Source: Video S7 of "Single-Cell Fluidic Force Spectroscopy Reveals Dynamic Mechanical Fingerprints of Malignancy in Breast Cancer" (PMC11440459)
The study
The authors compare three versions of the human breast cancer line MDA-MB-231: parental cells (WT), cells with the gap junction protein connexin 43 silenced (shCx43), and cells overexpressing it (Cx43D). They measure adhesion and mechanical properties and test the response to docetaxel (DTX), a drug that stabilises microtubules.

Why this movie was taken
It is the parental WT part of a set of three live recordings, one per cell type, made to accompany sensor measurements and fixed-cell actin staining. Cells were grown for 24 h on glass-bottom dishes. The single grey panel is a transmitted-light view with no fluorescent marker shown. According to the methods, five pretreatment images were taken at a 20-min interval, then 20 nM DTX was added and cells were imaged every 2 min for 60 min. A dot moves along a timeline at the bottom; the thick white part, labelled "Treatment with 20nM DTX", marks the treatment period. No clock or scale bar is visible.

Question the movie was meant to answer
Does the appearance or behaviour of parental cells change after docetaxel is added, and if so how, how soon, and in which cells?

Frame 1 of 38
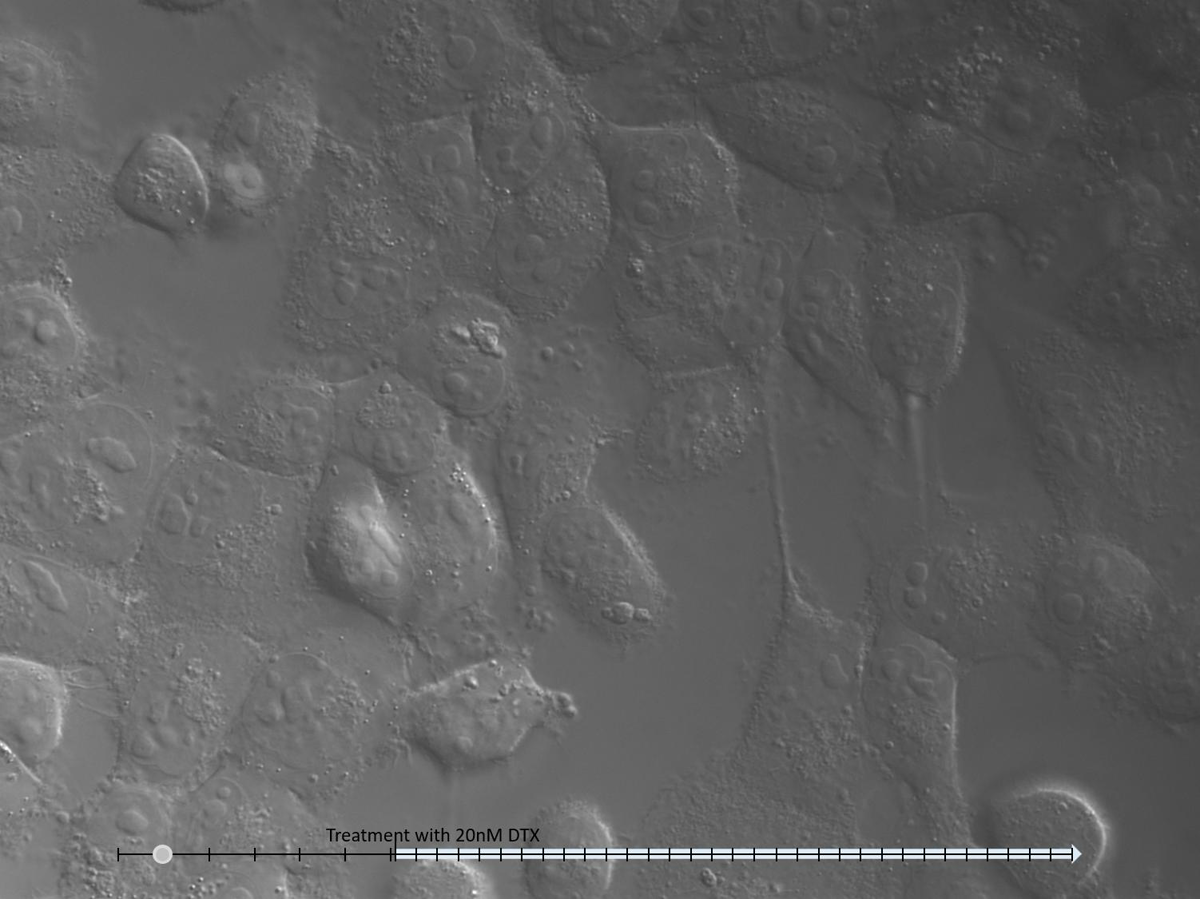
These are parental MDA-MB-231 cells, a triple-negative, mesenchymal-like breast cancer line, in their untreated state: the timeline dot sits before the drug bar. Most cells are well spread and form a loose, incomplete sheet with bare substrate between groups. Their nuclei hold large, prominent nucleoli, typical of cells making ribosomes heavily, and granules cluster beside many nuclei, probably lysosomes, endosomes or lipid droplets gathered by microtubule motors.

Actomyosin contraction and adhesion to the glass set how far each cell spreads, while dynamic microtubules carry cargo, help guide polarity and build the mitotic spindle. Both long, thin processes crossing the gap and fine fibres beside a thicker cell at the edge of the field suggest cells that have pulled back while still anchored. A few cells are rounded or raised, and one has a knobbly margin; they could be dividing, weakly attached or stressed, and one frame cannot say which.

Docetaxel will bind β-tubulin within microtubules and suppress their turnover. In other work its best-known result, mitotic arrest, builds up over many hours, so one hour mainly tests early changes in shape, adhesion and organelle movement. This already mixed population is the baseline for judging them.

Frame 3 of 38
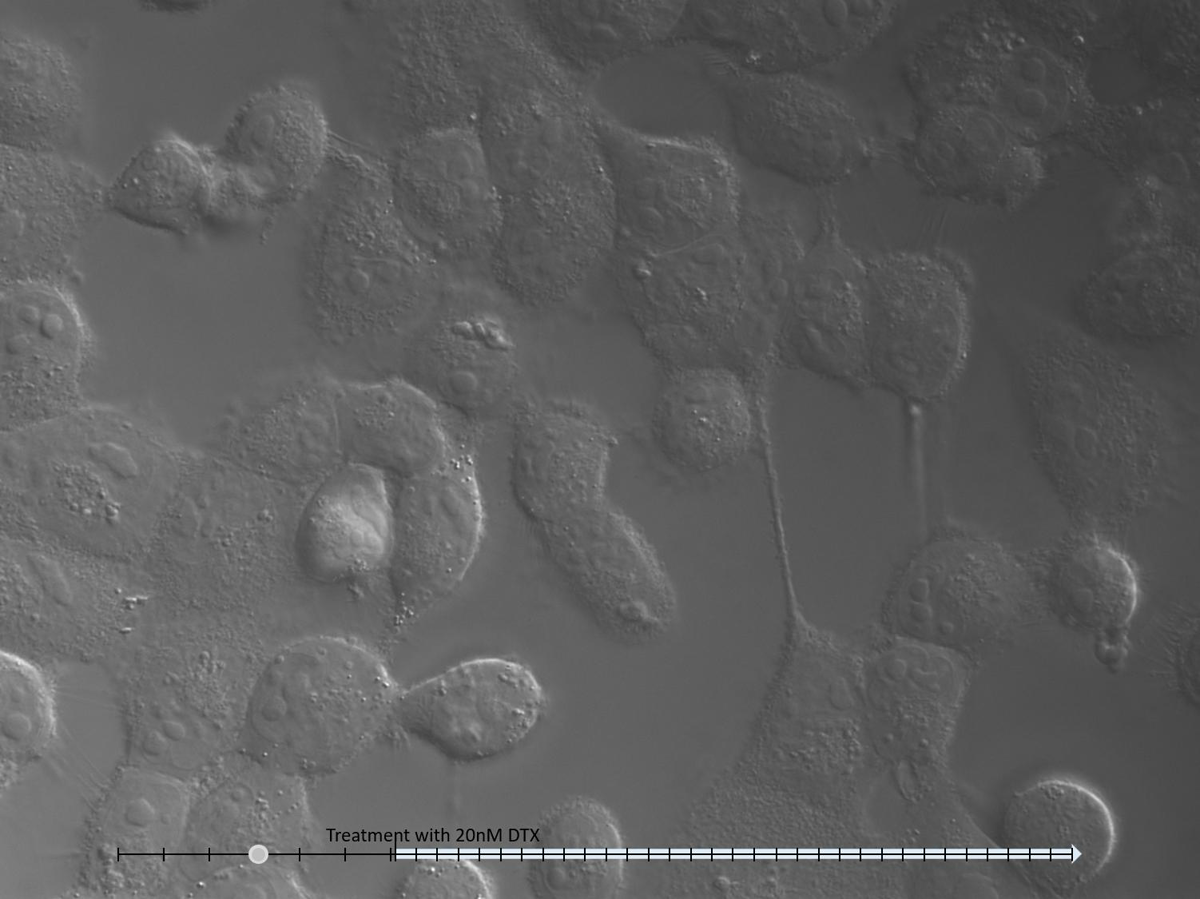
Many parental cells are pulling in their edges before any docetaxel is present, over about 40 min by the stated imaging interval. Bare substrate widens across much of the field, and cells that were flat in frame 1 become compact and more sharply outlined. Fine strands at several withdrawing margins are probably retraction fibres, membrane still held at old adhesion sites. The likely mechanism is actomyosin tension outcompeting adhesion and protrusion, though the image shows neither force nor adhesions.

Several retracting cells keep visible nucleoli, so this is not simply mitotic rounding. One cell near the right edge rounds further and gains a cluster of bleb-like bulges by frame 3. The earlier knobbly cell instead smooths into a pear shape tethered to its neighbour, which argues against steady disintegration.

Change in so many cells suggests a shared stress, perhaps temperature, pH, medium handling or light, although ordinary motility may contribute. The baseline is therefore drifting, and later retraction alone cannot be credited to the drug.

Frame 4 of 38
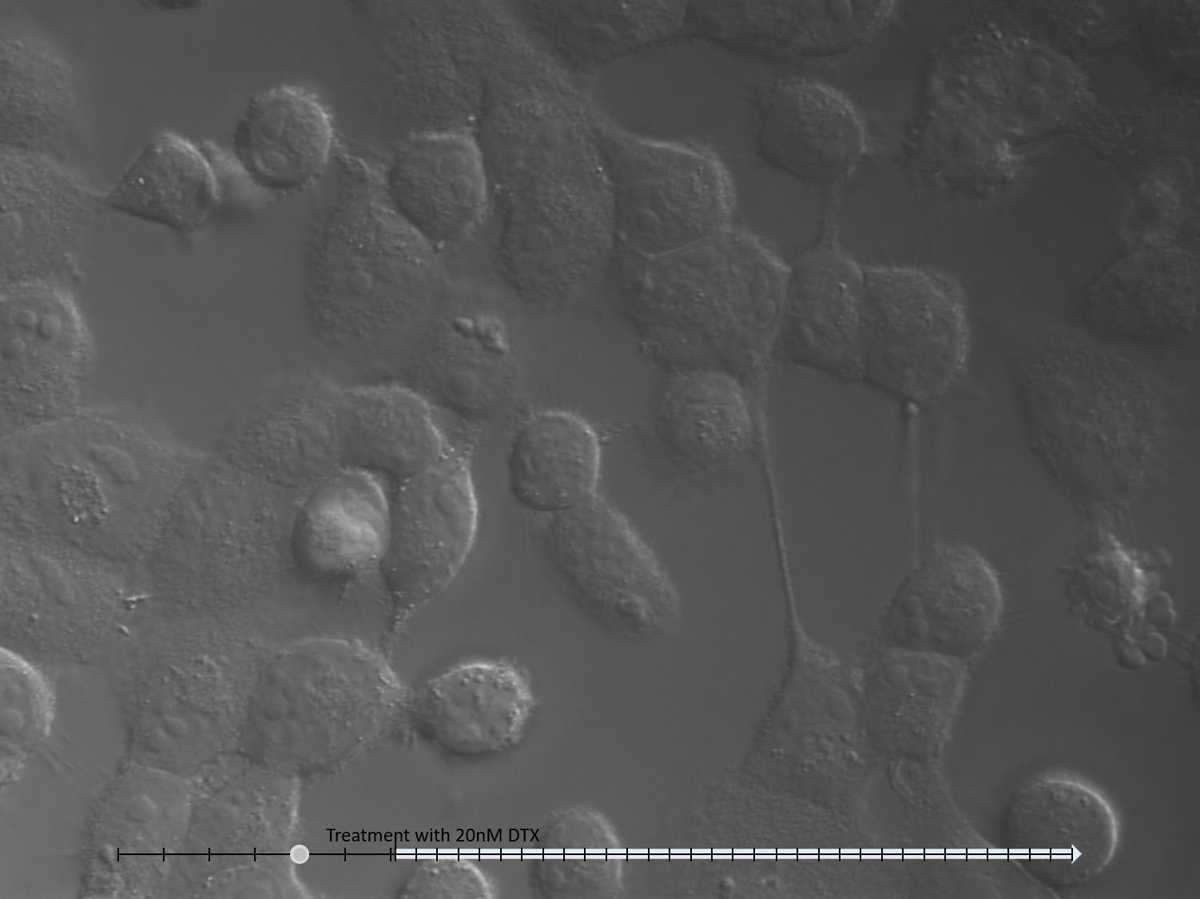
The parental cells keep rounding up in the untreated state, and one of them now contracts violently. Over roughly 20 min, the cell near the right edge that had a few bulges becomes a shrunken body covered in spherical blebs, while a rounded outline that looks like an intact nucleus stays visible inside it. Cortical actomyosin is probably squeezing cytoplasm out through weak points. In other systems caspase-activated ROCK drives this during apoptosis, but living cells that lose their grip can bleb in the same way. No death marker separates the two here, and docetaxel cannot be the cause.

Elsewhere, rounding is uneven. The pear-shaped cell draws into a near-sphere beside its neighbour, the upper cell of the central pair becomes compact, and a cell near the top rounds while staying tethered to the cell below. Most keep smooth outlines without bleb clusters, so they have lost their spread shape while the membrane still follows the cortex. Cells in the broad sheet at left stay flat, perhaps because neighbours and wider adhesions support them. The long process across the gap also persists, so anchorage is not failing everywhere.

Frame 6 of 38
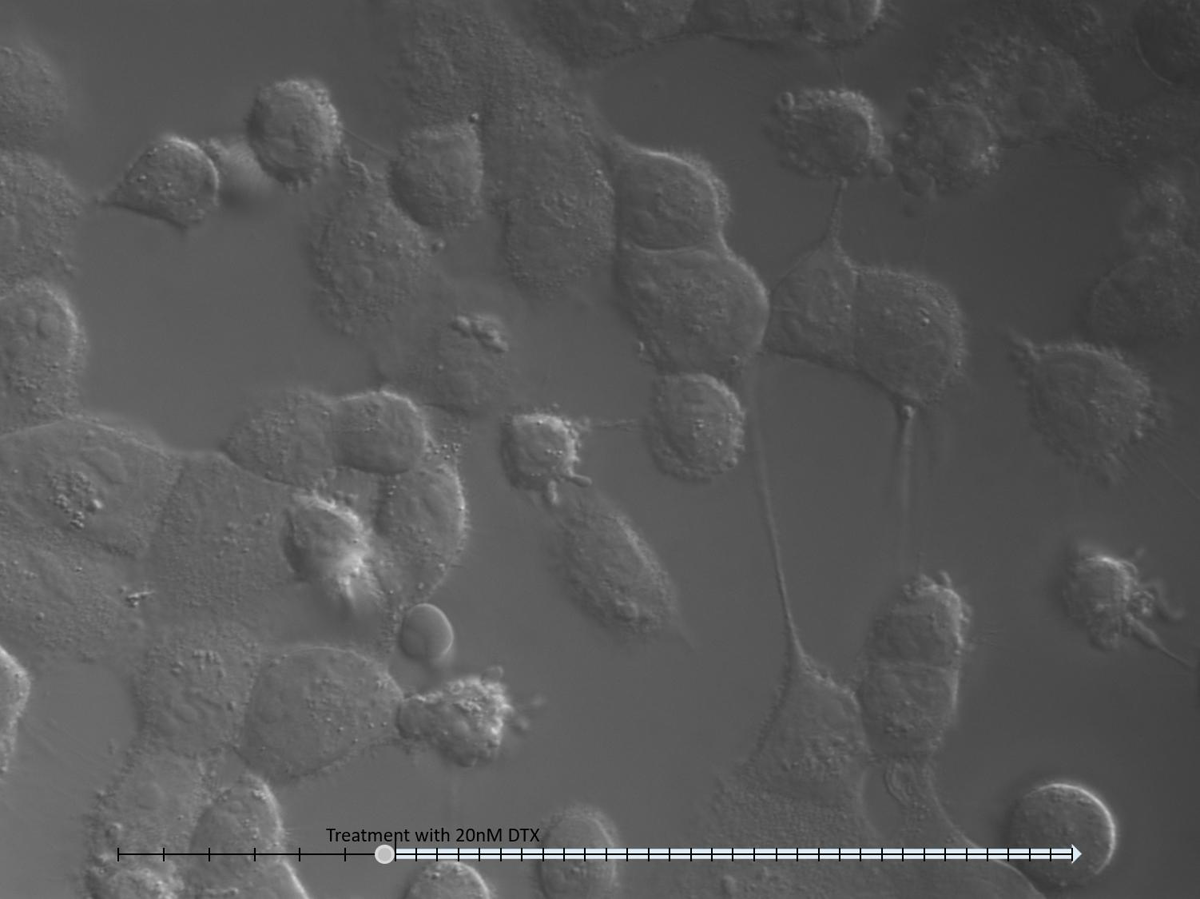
Smooth rounding now looks like the prelude to blebbing in several parental cells, still before docetaxel, since the timeline dot stops just short of the drug bar. The once pear-shaped cell beside its neighbour and the upper cell of the central pair both erupt in large blebs by frame 5, then shrink into rough bodies with short projections by frame 6. A smooth outline at frame 4 was therefore a stage on this course, not a separate, milder outcome.

Cortical contraction that drives cytoplasm into blebs, which are later withdrawn or shed, would explain the sequence. Early apoptosis does this, and so do living cells that have detached from much of their support; shape alone cannot tell them apart. The earlier shrunken cell near the right edge has also lost its largest blebs and bears a thin process, and the raised cell on the sheet goes from smooth to rough. A smooth, nearly featureless sphere appears near that raised cell, probably a large bleb or cell fragment of uncertain origin.

Smaller bulges spread to cells near the top and right, while the central pair's lower cell and the left sheet avoid collapse. Stress is therefore shared but its outcome varies, and later blebbing cannot by itself indicate a drug effect.

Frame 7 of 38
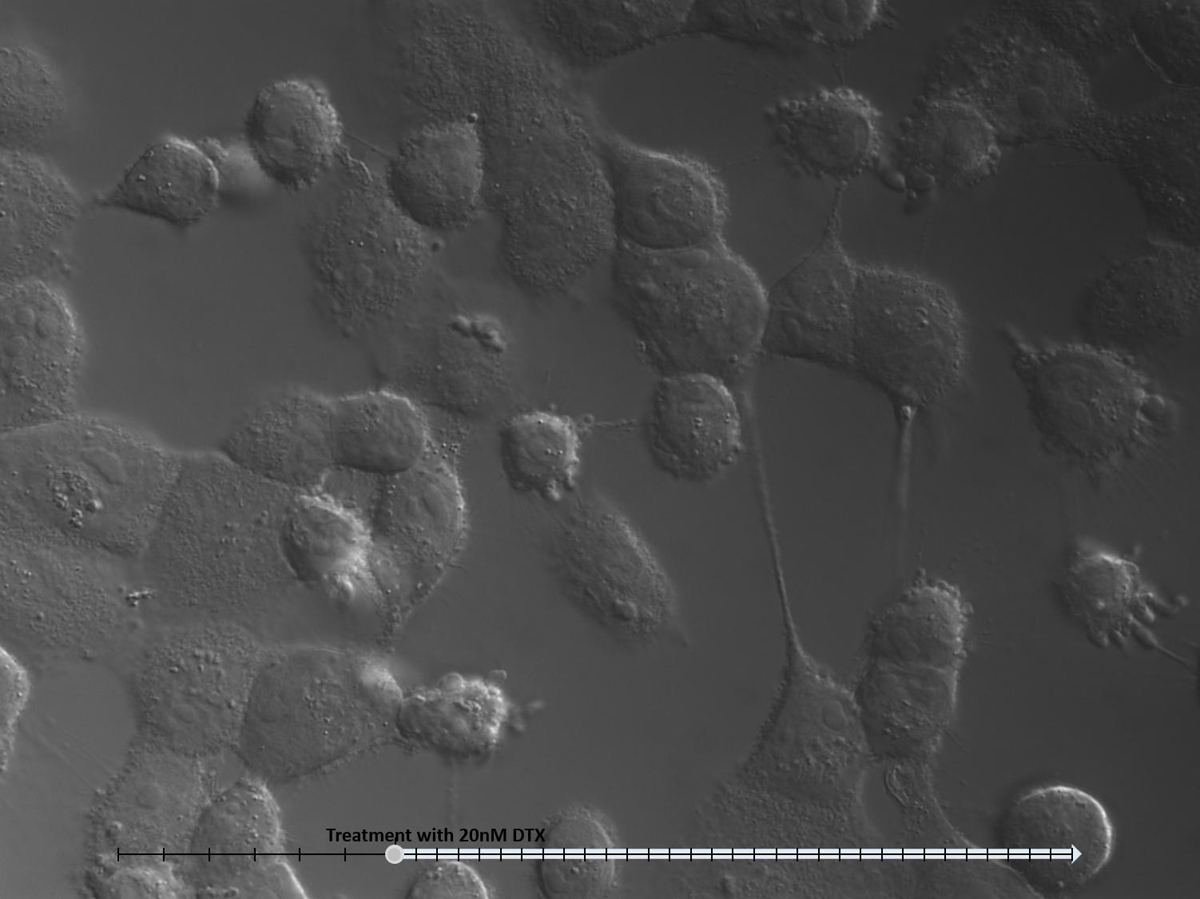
The parental cells have just entered the treatment period, and over probably about two minutes they continue the bleb turnover that began earlier, with no new shared response. In one of the two rounded cells near the top right, larger bulges swell from the lower margin, and the isolated cell at right gains a few at its edge. Meanwhile, the paired cells at the foot of the gap lose their larger bulges and show short, fine projections. Blebs typically expand when pressure pushes membrane off the cortex and retract once actin and myosin reassemble beneath it, so cells at different phases fit this cycle.

The smooth sphere leaves its place by the raised cell, and a blurred body appears over the flat cell below. If these are the same object, it was loose, perhaps shifted by drug addition.

The left sheet stays spread and the long process holds. Docetaxel may be starting to reach microtubules, but nothing here can be attributed to it.

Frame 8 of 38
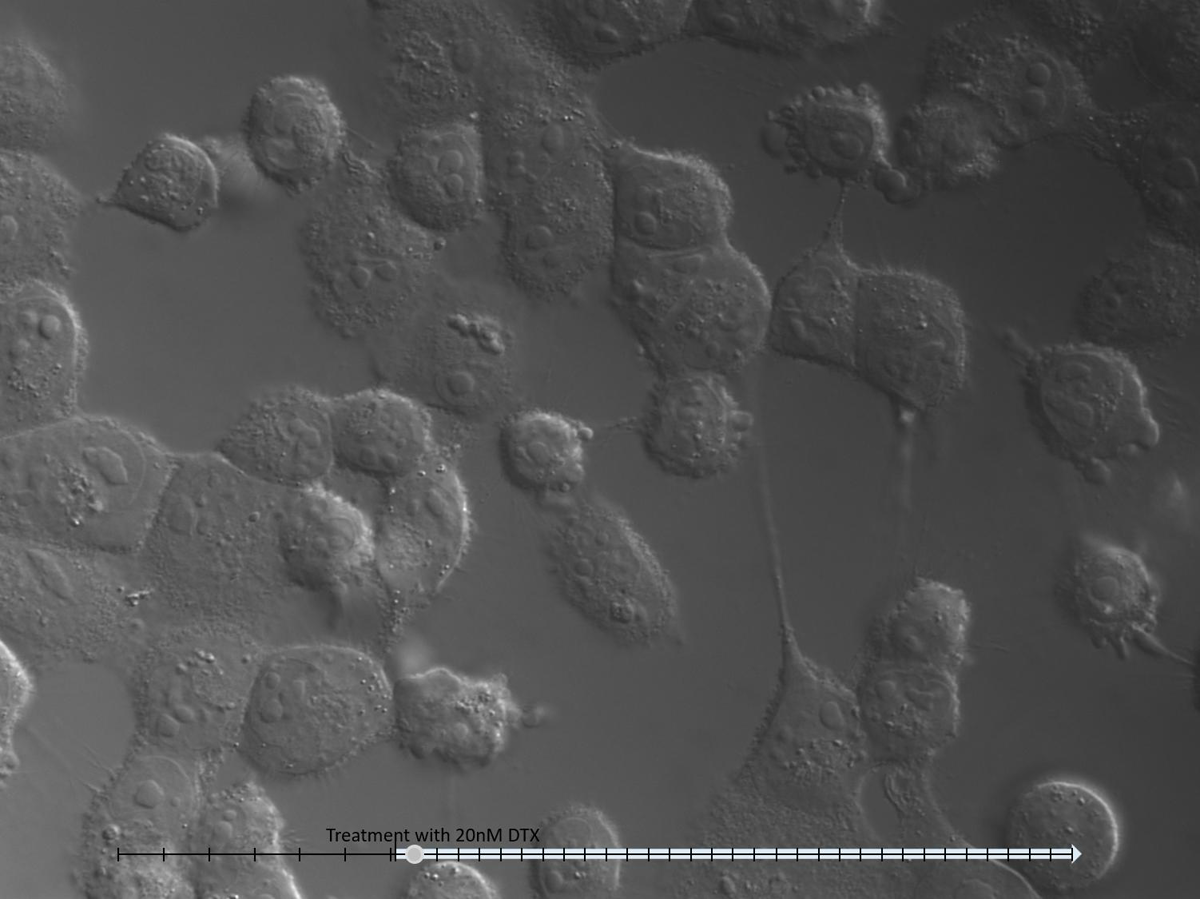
The parental cells keep cycling their blebs a few minutes at most into treatment, with no new shared collapse. The focal plane has shifted to mid-nucleus, so the nuclei and nucleoli that seem to emerge across the sheet are a change of view, not a drug response.

That view helps interpret the sickest cells. The shrunken cell near the right edge, the compact upper cell of the central pair and the raised cell on the sheet all appear to contain rounded internal outlines that look like nuclei, without obvious fragmentation. This favours the non-lethal reading: at least some of these cells may be contracted and blebbing while their nuclei remain whole, although early apoptosis remains possible without a marker.

Broad bulges now edge the isolated cell at right, and small ones line the central pair's lower cell and a cell near the top right, consistent with cortical contraction continuing. The left sheet stays spread, and the long process still spans the gap. Docetaxel's effect, if any, is not yet distinguishable.

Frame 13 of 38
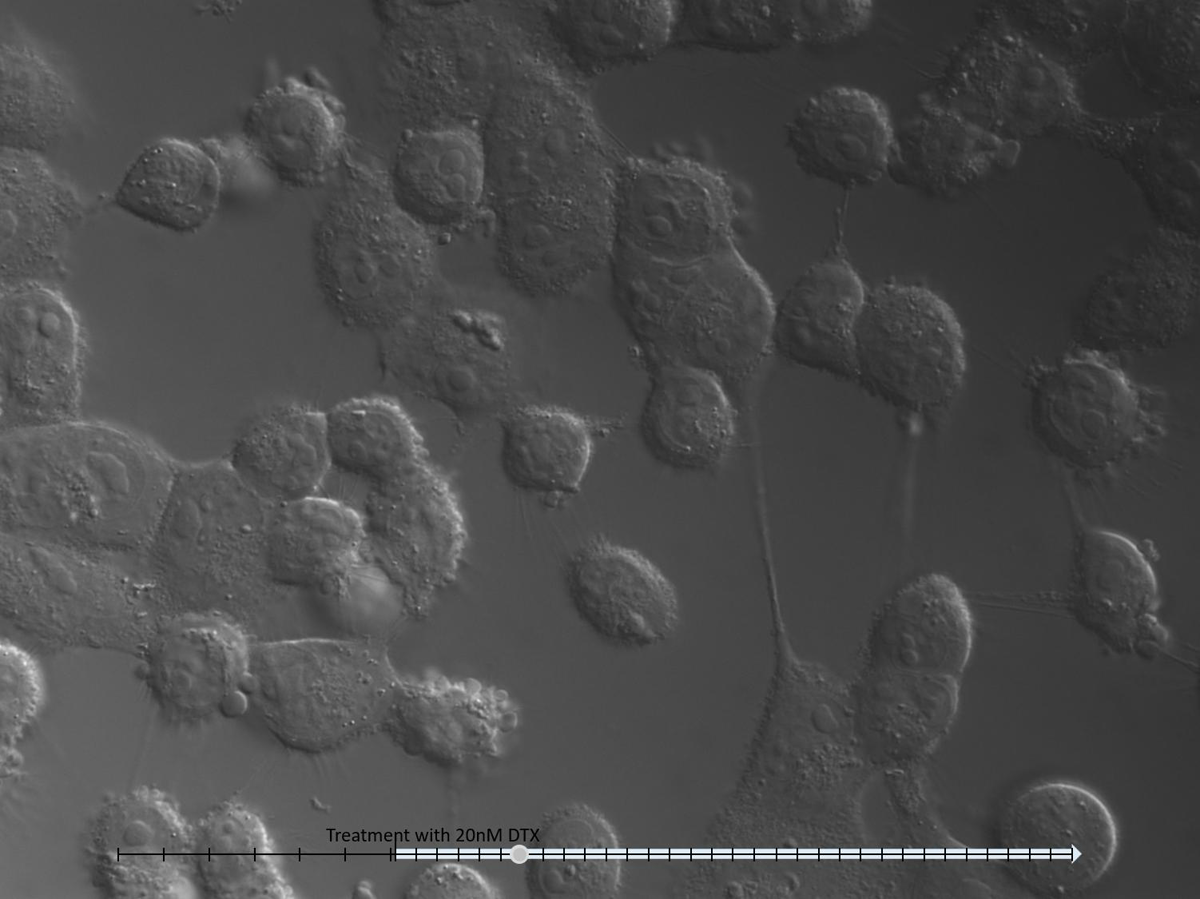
Contraction now reaches the lower part of the left sheet, which had stayed spread, over about 10 min of treatment. The cell at the sheet's lower edge draws in, parts from the cells below, leaves thin retraction fibres and buds small blebs. The central pair's lower cell compacts into an oval, and the two cells below the top-right blebbing cell round up, opening a cleft along their shared border.

Blebbing reverses elsewhere, most clearly in the shrunken cell near the right edge. It swells back into a smooth, pear-shaped body with a clear nucleus, its blebs confined to the lower end and strands tying it to the isolated cell above. Such re-expansion argues against steady apoptotic breakdown in this cell. The central pair's upper cell, the top-right cell and the raised cell also regain smoother outlines. A blurred mass swells beside the raised cell, either a very large bleb or a rounded cell lying above focus. The pear-derived cell keeps blebbing.

This continues the pre-drug retraction, but docetaxel could add to it. Taxanes can release the RhoA activator GEF-H1 from microtubules, and 10 µM paclitaxel makes this cell line round and bleb quickly (PMC13751295); that does not show what 20 nM docetaxel does here. The upper sheet and long process hold.

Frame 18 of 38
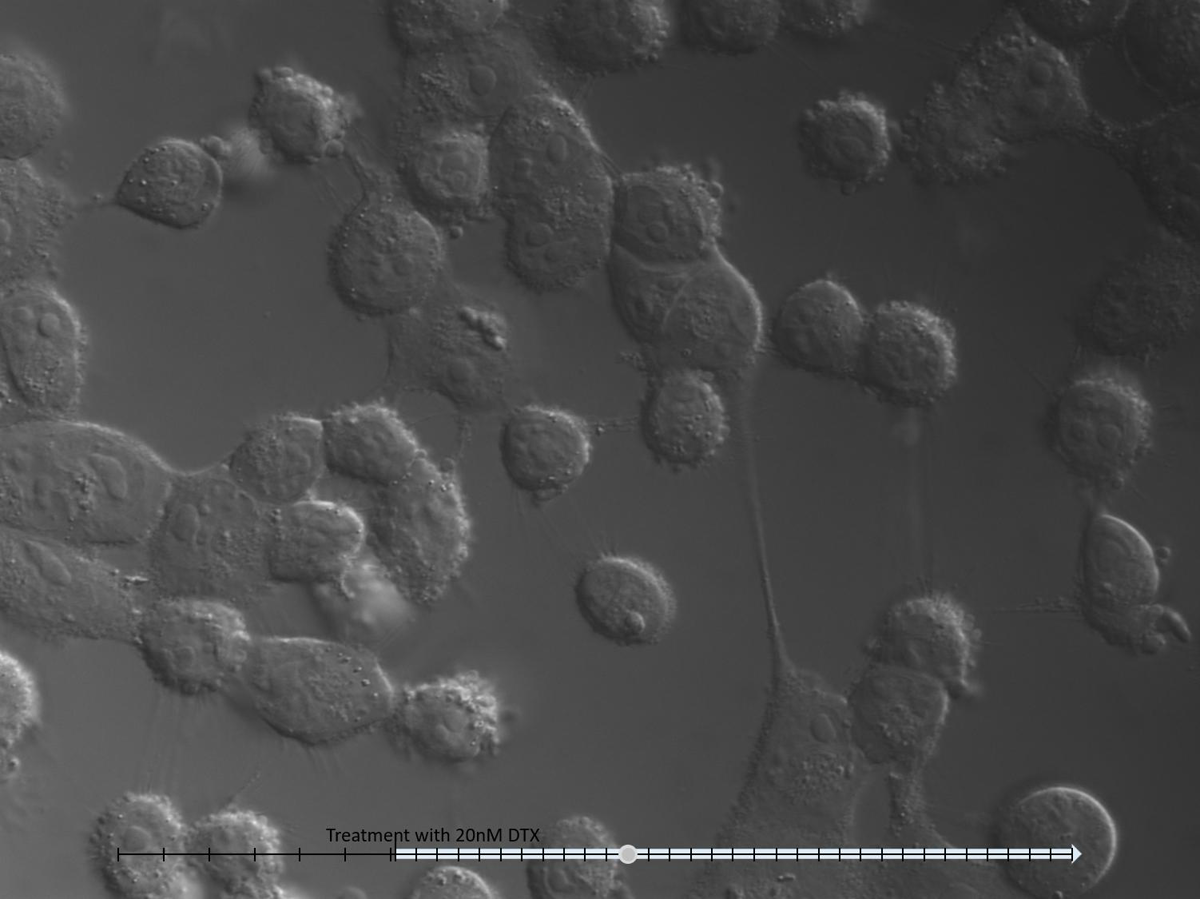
Contraction now reaches the upper cells that held until frame 13, over roughly the next 10 min of treatment. The broad cell beside the top group and its neighbour below draw in their margins and become thicker and sharply outlined, with nucleoli still visible. The two cells below the top-right cell round further, and the strand joining them to it is lost, leaving the top-right cell visibly separate. Cortical tension is probably still beating adhesion, now pulling apart old contacts.

Blebs meanwhile shift in scale. The isolated cell at right and the cell at the sheet's lower edge replace large bulges with fine roughness, while the pear-derived cell throws out big blebs and pulls them in within a few minutes. That turnover suggests a working actomyosin cortex. The upper cell of the pair right of the long process goes from smooth to knobbly.

The left sheet and long process persist. Since frame 8 the cells have given up roughly an eighth of the area they covered, so retraction is brisk in these first 20 min of docetaxel. A contribution from the drug is possible, but comparable shrinkage happened before it, and medium addition and more frequent imaging began at the same moment.

